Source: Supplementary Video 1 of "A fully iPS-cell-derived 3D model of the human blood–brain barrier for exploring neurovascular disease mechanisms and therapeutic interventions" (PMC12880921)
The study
The authors differentiate human induced pluripotent stem cells into endothelial cells, mural cells (pericytes or smooth muscle cells) and astrocytes, embed them together in a fibrin gel in the middle channel of a microfluidic chip, with medium channels on either side, and examine the vessel-like tubes that the endothelial cells form.

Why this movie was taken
It is part of the basic functional description of the 3D model. Human blood was put into the chip under gravity-driven flow. The view is a single panel that appears to be transmitted light, with no fluorescent marker; brown colour is as seen by the camera. The caption does not say which mural cell type was used, or the age of the culture. No genotype is given. No clock, frame interval or scale bar is given. The picture darkens at the end of the file, apparently a video fade.

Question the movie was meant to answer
When human blood is supplied to the chip, where are the blood cells, and do they move, and how, relative to the vessel-like tubes and the surrounding gel?

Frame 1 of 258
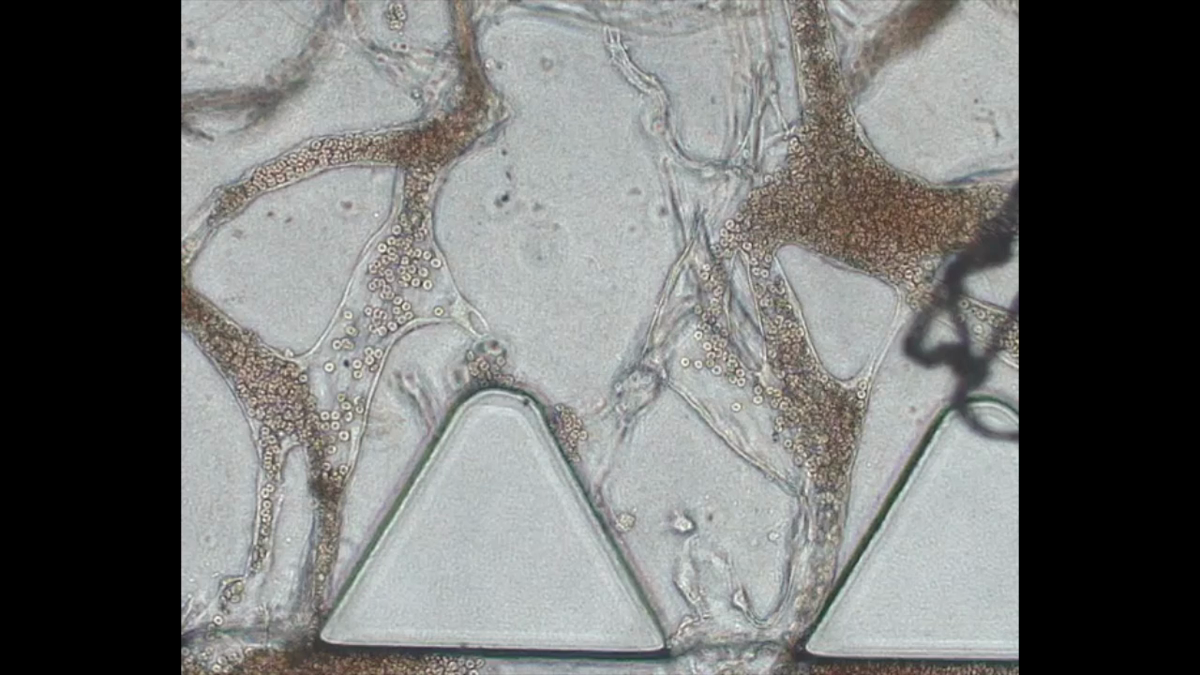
Endothelial cells, grown in fibrin with mural cells and astrocytes, have assembled into a branching network of hollow tubes, and human red blood cells already fill much of it. The posts separate the gel from a medium channel; the tubes run down between them toward that channel, where more blood has collected. Gravity sets a pressure difference between the side channels, so blood should enter any lumen that opens to a channel and move if the path continues to an exit. The movie tests whether these lumens are connected and whether their walls hold the cells in.

Haemoglobin absorption and the ring-like look of single cells identify the red cells without a label. They sit between thin, continuous wall lines, densely packed in wide junctions and narrow branches but sparse in one broad segment, where single cells stand apart. Taking a red cell as about 7–8 µm, lumens range from two or three cells across to many times that. Most of the intervening gel is free of blood cells, which argues for confinement, although small clusters beside a post cannot be assigned to a lumen. The slender cells between tubes are probably mural cells or astrocytes. One frame cannot distinguish flowing blood from stalled blood.

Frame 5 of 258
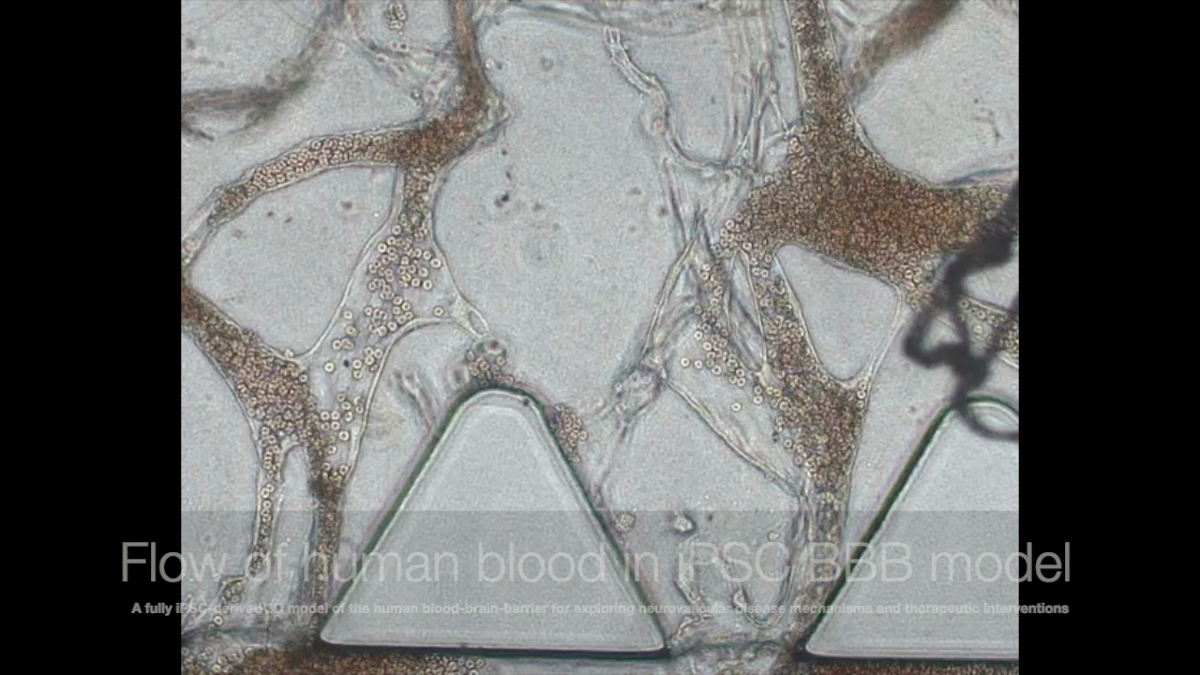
The red cells do not move at all over these few frames, and flow cannot be judged yet, because the opening picture appears to be held still. In the sparse, broad segments each isolated cell keeps the same neighbours and the same distance from the endothelial wall, and the pair in the corner of the wide junction beside the post also stays put. Only the title changes, fading in over an otherwise identical scene.

The scene therefore shows where the blood lay at one instant: packed in some branches, sparse in others, with most of the gel free of cells. It cannot separate flowing from stagnant blood, and the unchanged wall lines and cell-free gel do not yet test calibre or retention.

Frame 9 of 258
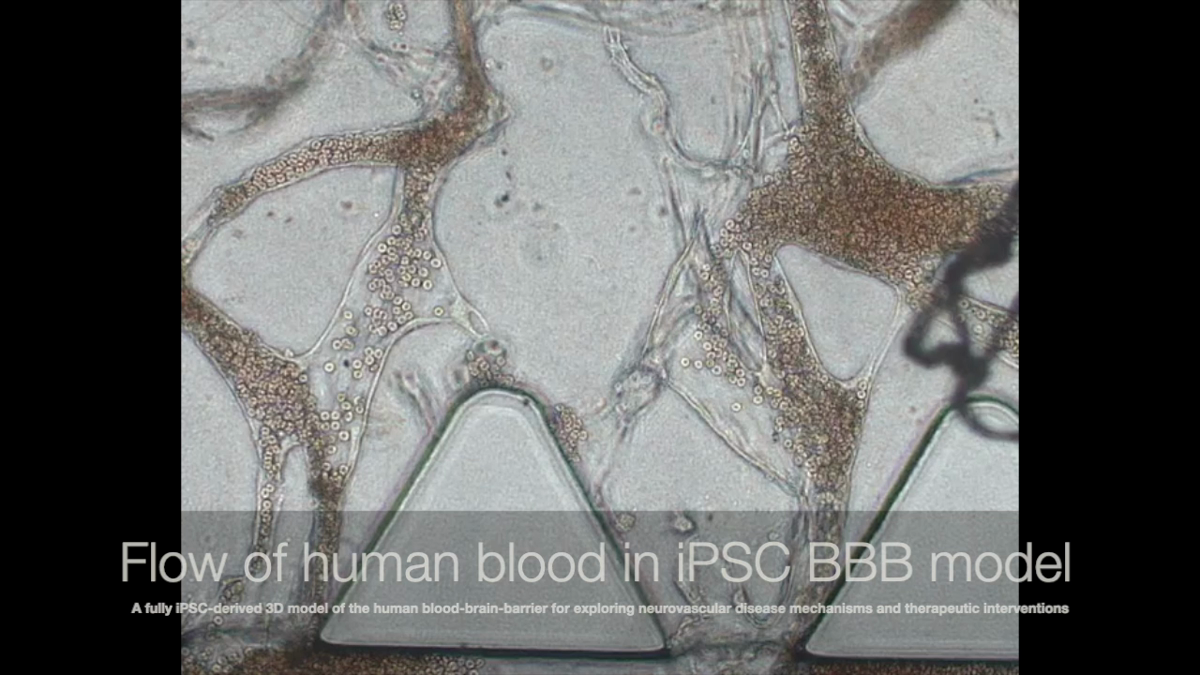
The red cells still show no movement, and the opening image is most probably being held while the title fades in. Isolated cells in the sparse segments keep their spacing from neighbours and from the endothelial wall, and the packed columns are equally unchanged. The two small red-cell clusters against the post also keep their shape. They could be blood in a lumen pressed against the post or cells trapped at the gel–post boundary, and a still picture does not separate these.

This is not evidence of stasis. Without live footage the constant tube calibre and the cell-free gel describe one moment only, so perfusion and wall integrity remain untested.

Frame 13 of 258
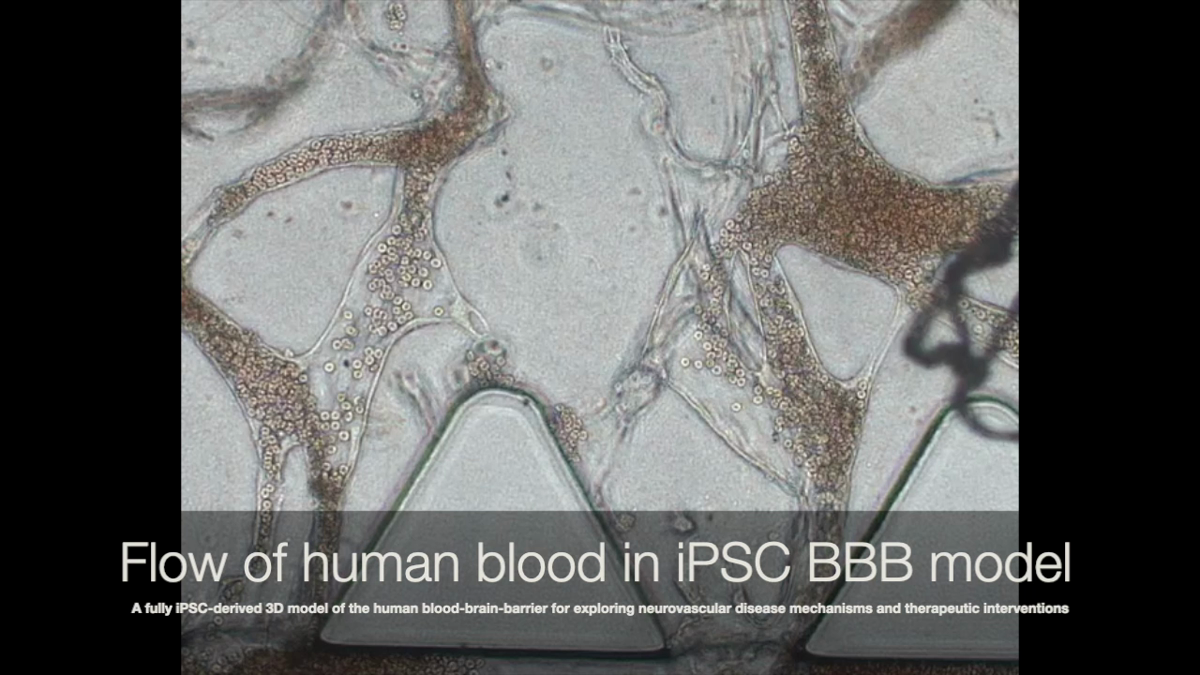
The red cells again show no visible change, so this interval adds no evidence of flow, leakage or vessel remodelling. The well-separated cells in the sparse segment keep their positions and their face-on ring outlines. In live blood, cells carried in shear often tumble or tilt, so steady rings would be informative, but here the whole scene, background grain included, is unchanged beneath the fading title. A held opening image explains this better than cells settled on a lumen floor. The clusters against the post and the endothelial wall lines are likewise unchanged, and blood flow and wall integrity under flow remain untested.

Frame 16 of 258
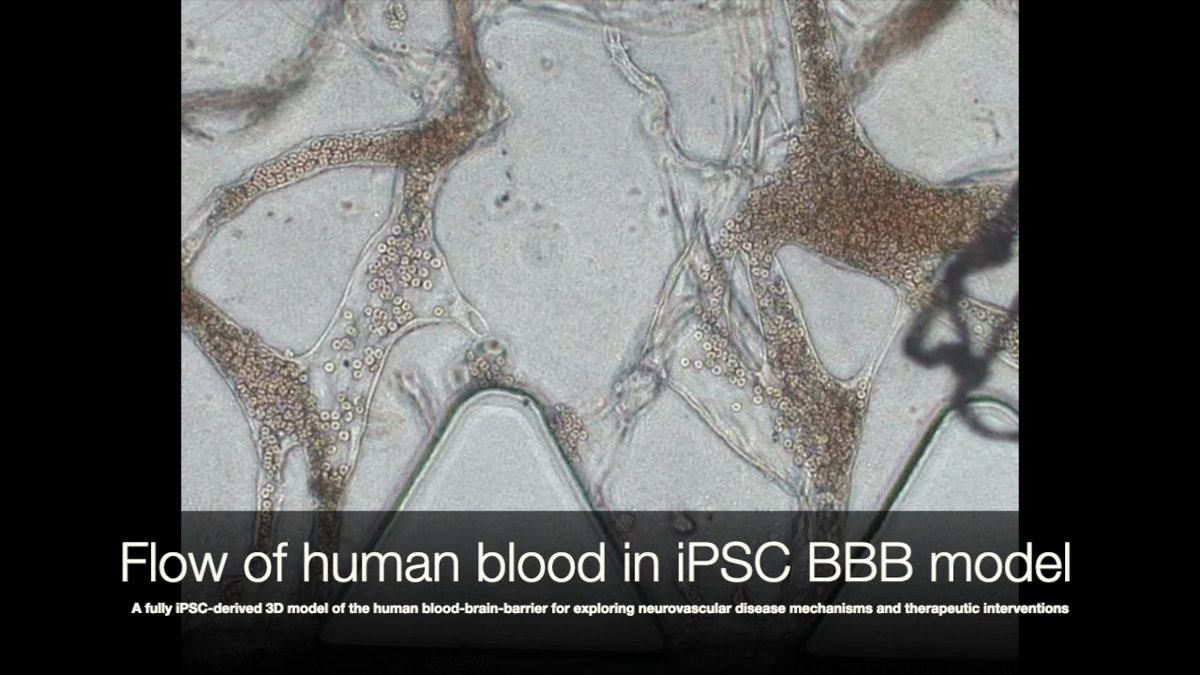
The red cells still hold their positions, and nothing in this interval reports flow. In the sparse segment the single cells keep their neighbours, their face-on outlines and their distance from the endothelial wall. The lone cell near the tapering tip of the tube above the post, and the clusters against the post, are also unchanged. The blood in the medium channel below the posts has become hard to see, but only because the title's dark backing has deepened over it; this is not evidence of blood draining from the channel or entering the tubes.

Live footage of free red cells should show at least slight jitter, and none appears even in the loosest lumens. That points to a held opening image more than to stagnant blood, so perfusion and wall integrity remain untested.

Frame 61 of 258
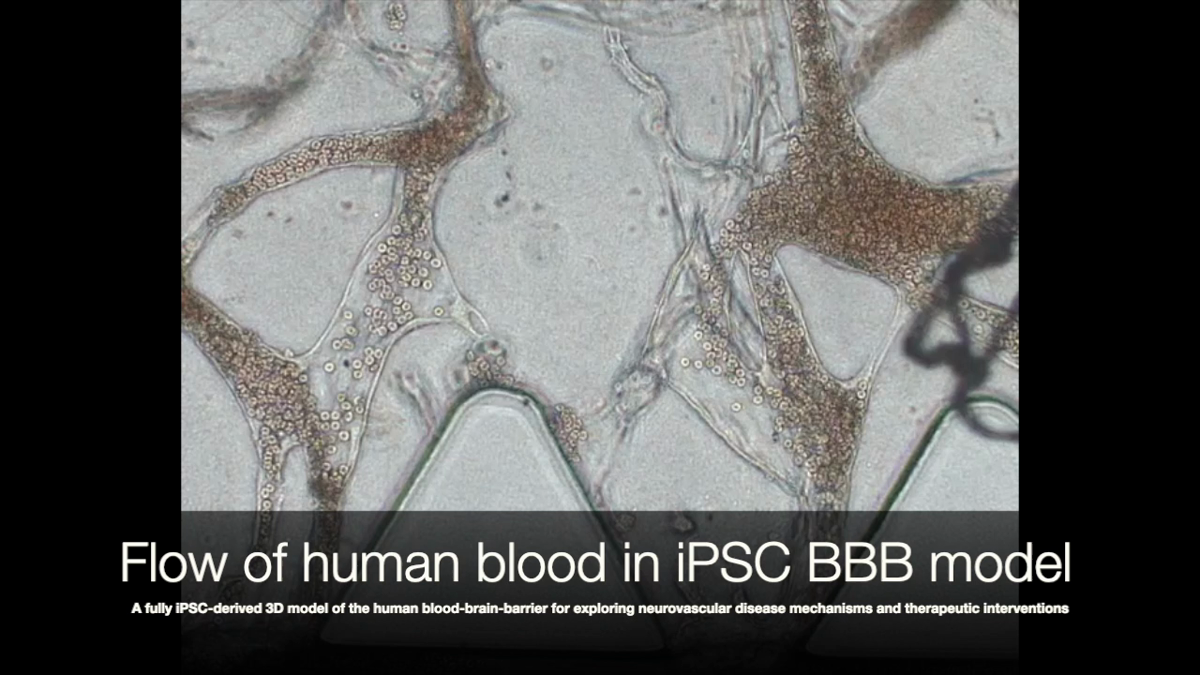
The red cells still do not move, now over an interval several times longer than any earlier one, because the opening picture is still being held behind the title. In the sparse segment beside the post, every ring-shaped cell keeps its neighbours, its face-on outline and its gap to the endothelial wall. The single-file cells in the narrow branch below it and the clusters against the post also match one for one.

The longer interval makes live but stagnant blood very unlikely: loose cells in so many separate lumens would not share complete stillness, and the grain of the empty gel does not refresh either. The unchanged walls and cell-free gel therefore describe how the blood was distributed at one moment, and do not yet test perfusion or retention under flow.

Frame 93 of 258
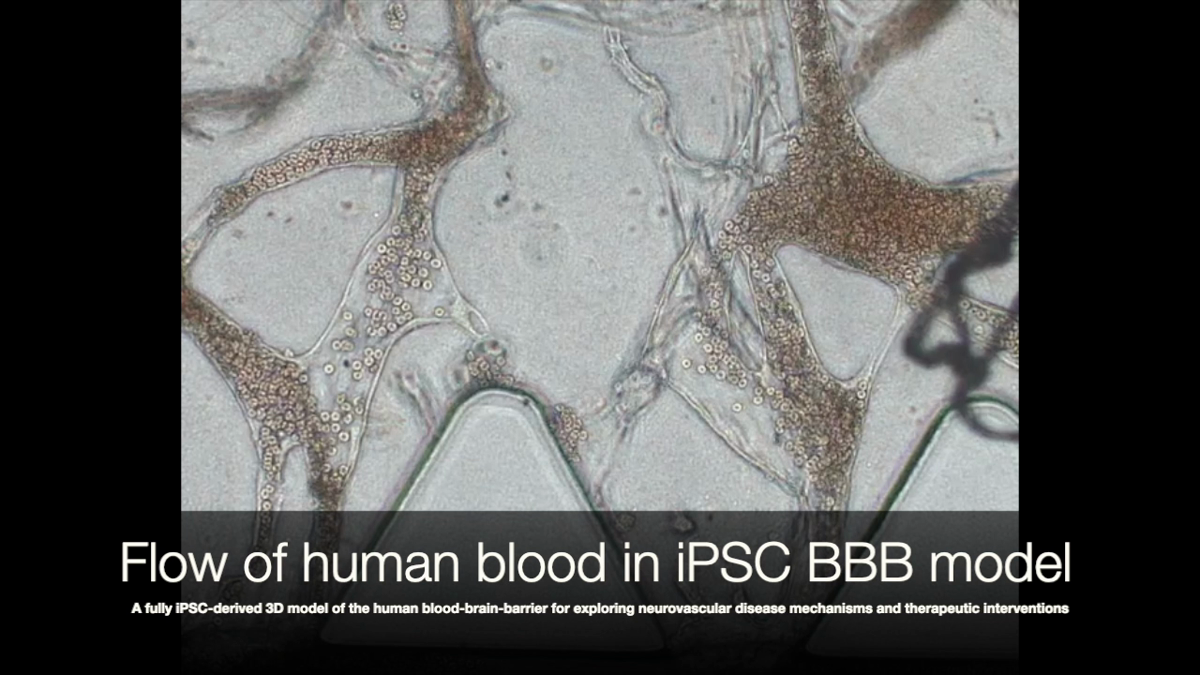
The blood begins to move at the very end of this interval. The opening picture stays fixed until about frame 90; in the last few frames red cells advance together in many lumens, all toward the medium channel. Cells in the tube feeding the wide junction go fastest, about a quarter of a cell diameter in two frames. Those in the sparse pocket beside the descending tube move a similar distance and begin to regroup. In the sparse segment by the other post the step is only about a tenth of a diameter.

The common direction and simultaneous start fit a pressure difference acting across a connected network, with speed set by each path's resistance. The onset on screen marks the start of live footage, so it need not be the moment flow began. The post clusters stay put, the endothelial walls keep their place, and no red cell is seen entering the gel.

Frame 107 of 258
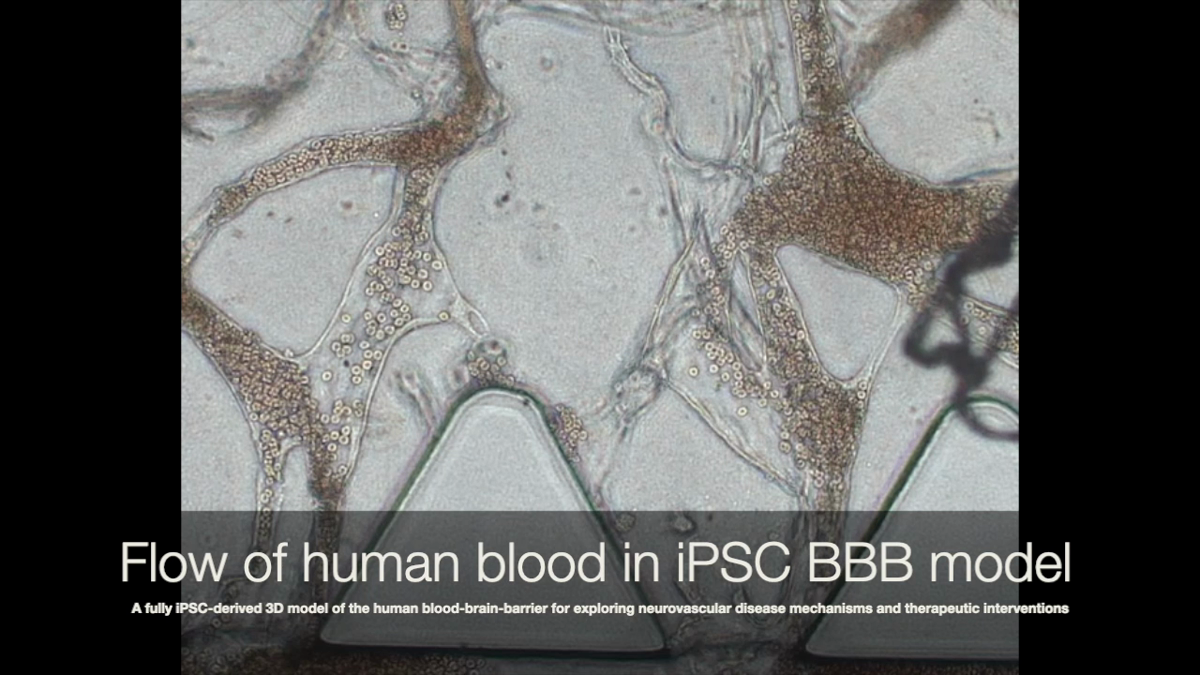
Red cells are now moving through the endothelial network toward the medium channel, and they do so in a brief push followed by slow creep. The push peaks within the first few frames in all the flowing lumens together. Blood in the tube feeding the wide junction advances about a cell diameter overall, and separate rings replace dense packing in its descending branch, so a more dilute stretch is passing. In the pocket beside that branch, the outlying cell also moves about one diameter toward the channel while its neighbours regroup.

In the sparse segment by the other post, cells near its lower end move nearly half a diameter and those in its upper group less. Its lone cell creeps toward the tapering tip. The segment is therefore slow but connected. Low-resistance branches probably take most of the flow.

The post clusters hold still, and the moving cells remain within the wall lines. Blood in the channel reappears only because the title backing is fading.

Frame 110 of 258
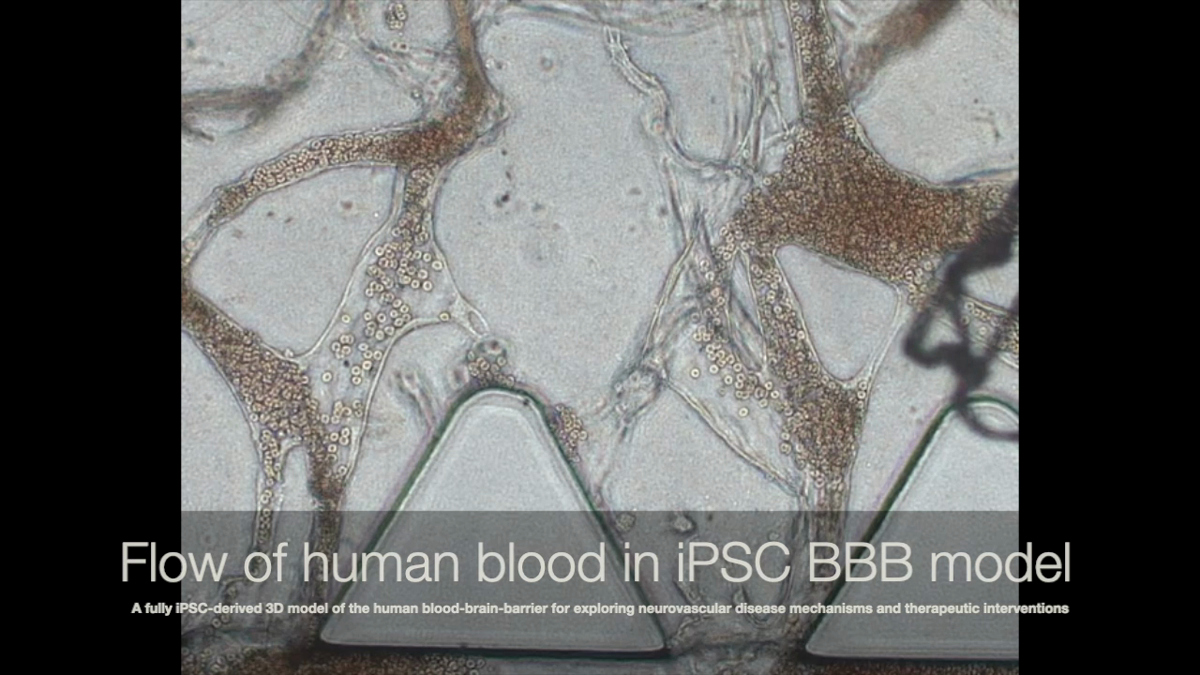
The blood creeps slowly toward the medium channel over this short interval, in the lull after the earlier push. Cells in the feeding tube advance about a fifth of a diameter. In the pocket beside the descending tube the outlying red cell moves about as far, and its face-on ring shows no tumbling. The sparse segment by the other post moves still less, so the difference between paths persists even at low speed, as expected if each has its own resistance.

The lone cell at the tapering tip above that post shifts barely if at all, and both post clusters stay in place. So little movement in so few frames cannot distinguish slow flow from adhesion there. No red cell visibly crosses a wall into the gel.

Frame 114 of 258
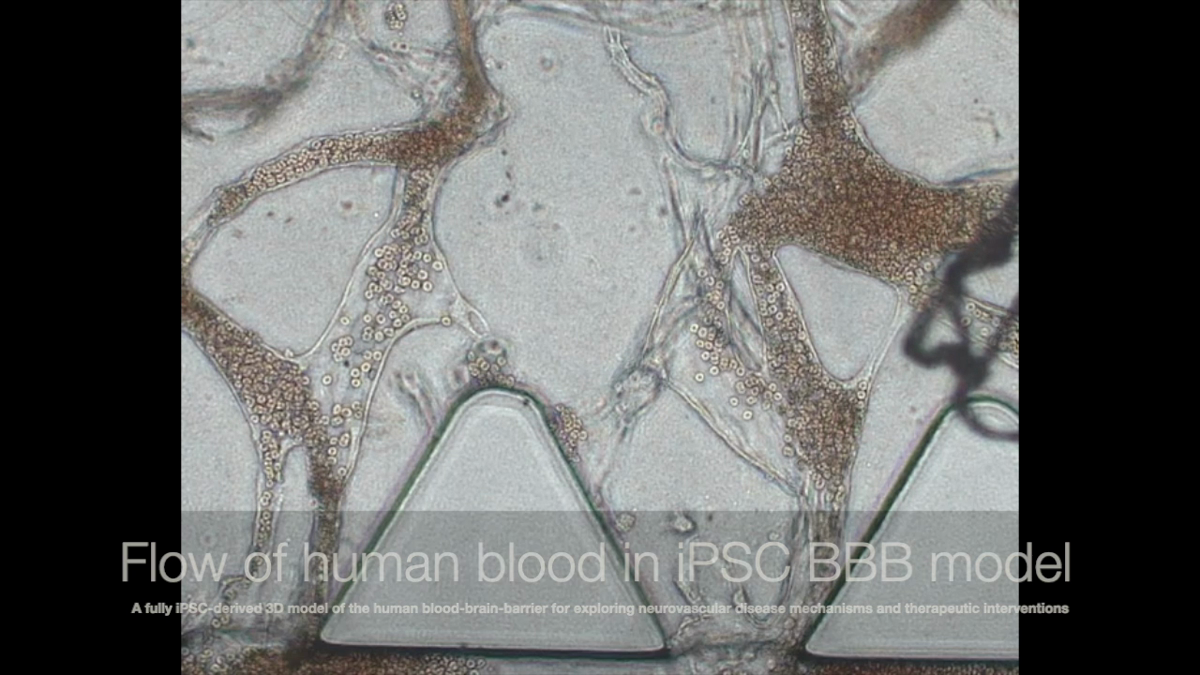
A second push moves blood toward the medium channel in every flowing lumen at once. It peaks near frame 112, so speed rises and falls within this short interval. In the pocket beside the descending tube the outlying cell advances by roughly half its diameter, and its neighbours shift and regroup instead of moving as a rigid group, so they are probably free in the plasma. The feeding tube gains a similar distance, and the sparse segment by the other post about a fifth of a diameter. Such a synchronous step suggests a fluctuating driving pressure, not separate local events; steady gravity alone would not produce it.

The lone cell at the tapering tip also moves, about half a diameter, onto the lower wall line beside the slender cell. It has not visibly passed that line. The post clusters stay in place, and no other cell leaves the wall lines.

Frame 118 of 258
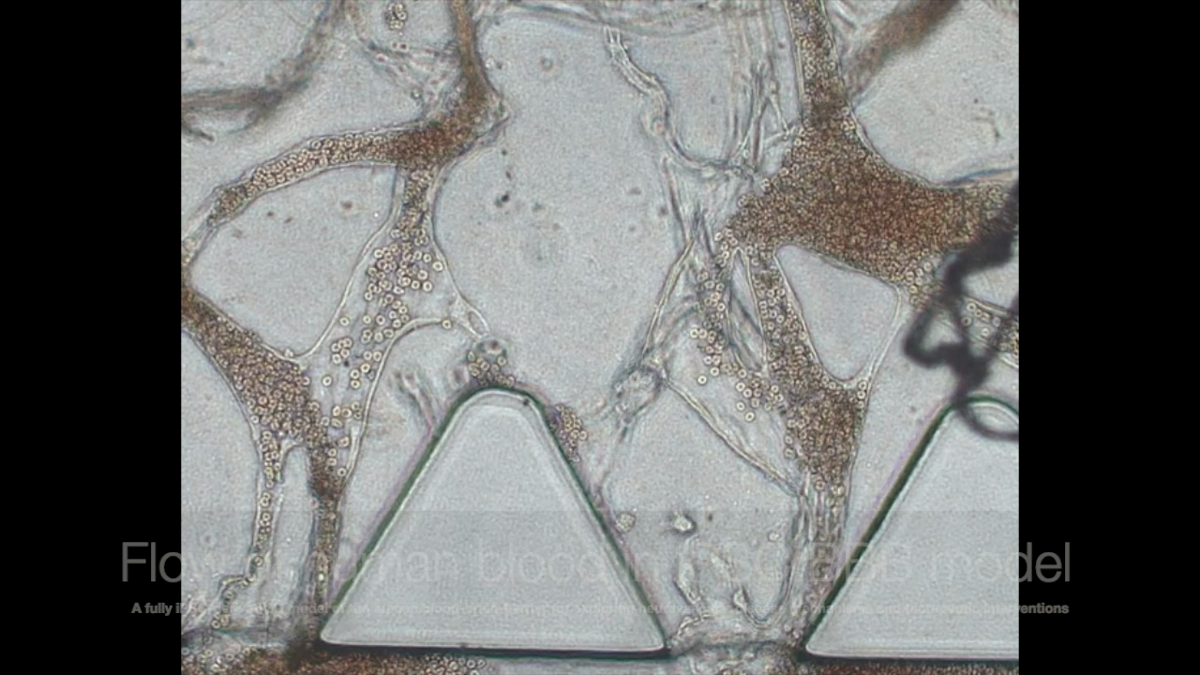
The blood slows again after the push, still heading toward the medium channel. In the pocket beside the descending tube, the outlying cell creeps about a third of its diameter and keeps its face-on ring. The looser cells nearer the tube regroup more and come closer to it, which fits a slow margin being drawn into a faster stream. Friction with the lumen floor could also hold the outlying cell back.

The feeding tube advances about a third of a diameter, and the sparse segment by the other post a tenth or less, so it is slow but not stagnant.

The lone cell at the tapering tip now lies across the lower wall line, partly on its gel side. It may be entering a narrow lumen or gap beside the slender cell, or simply passing above or below the wall in depth. It keeps a sharp round ring, with no sign of squeezing. Both post clusters stay fixed.

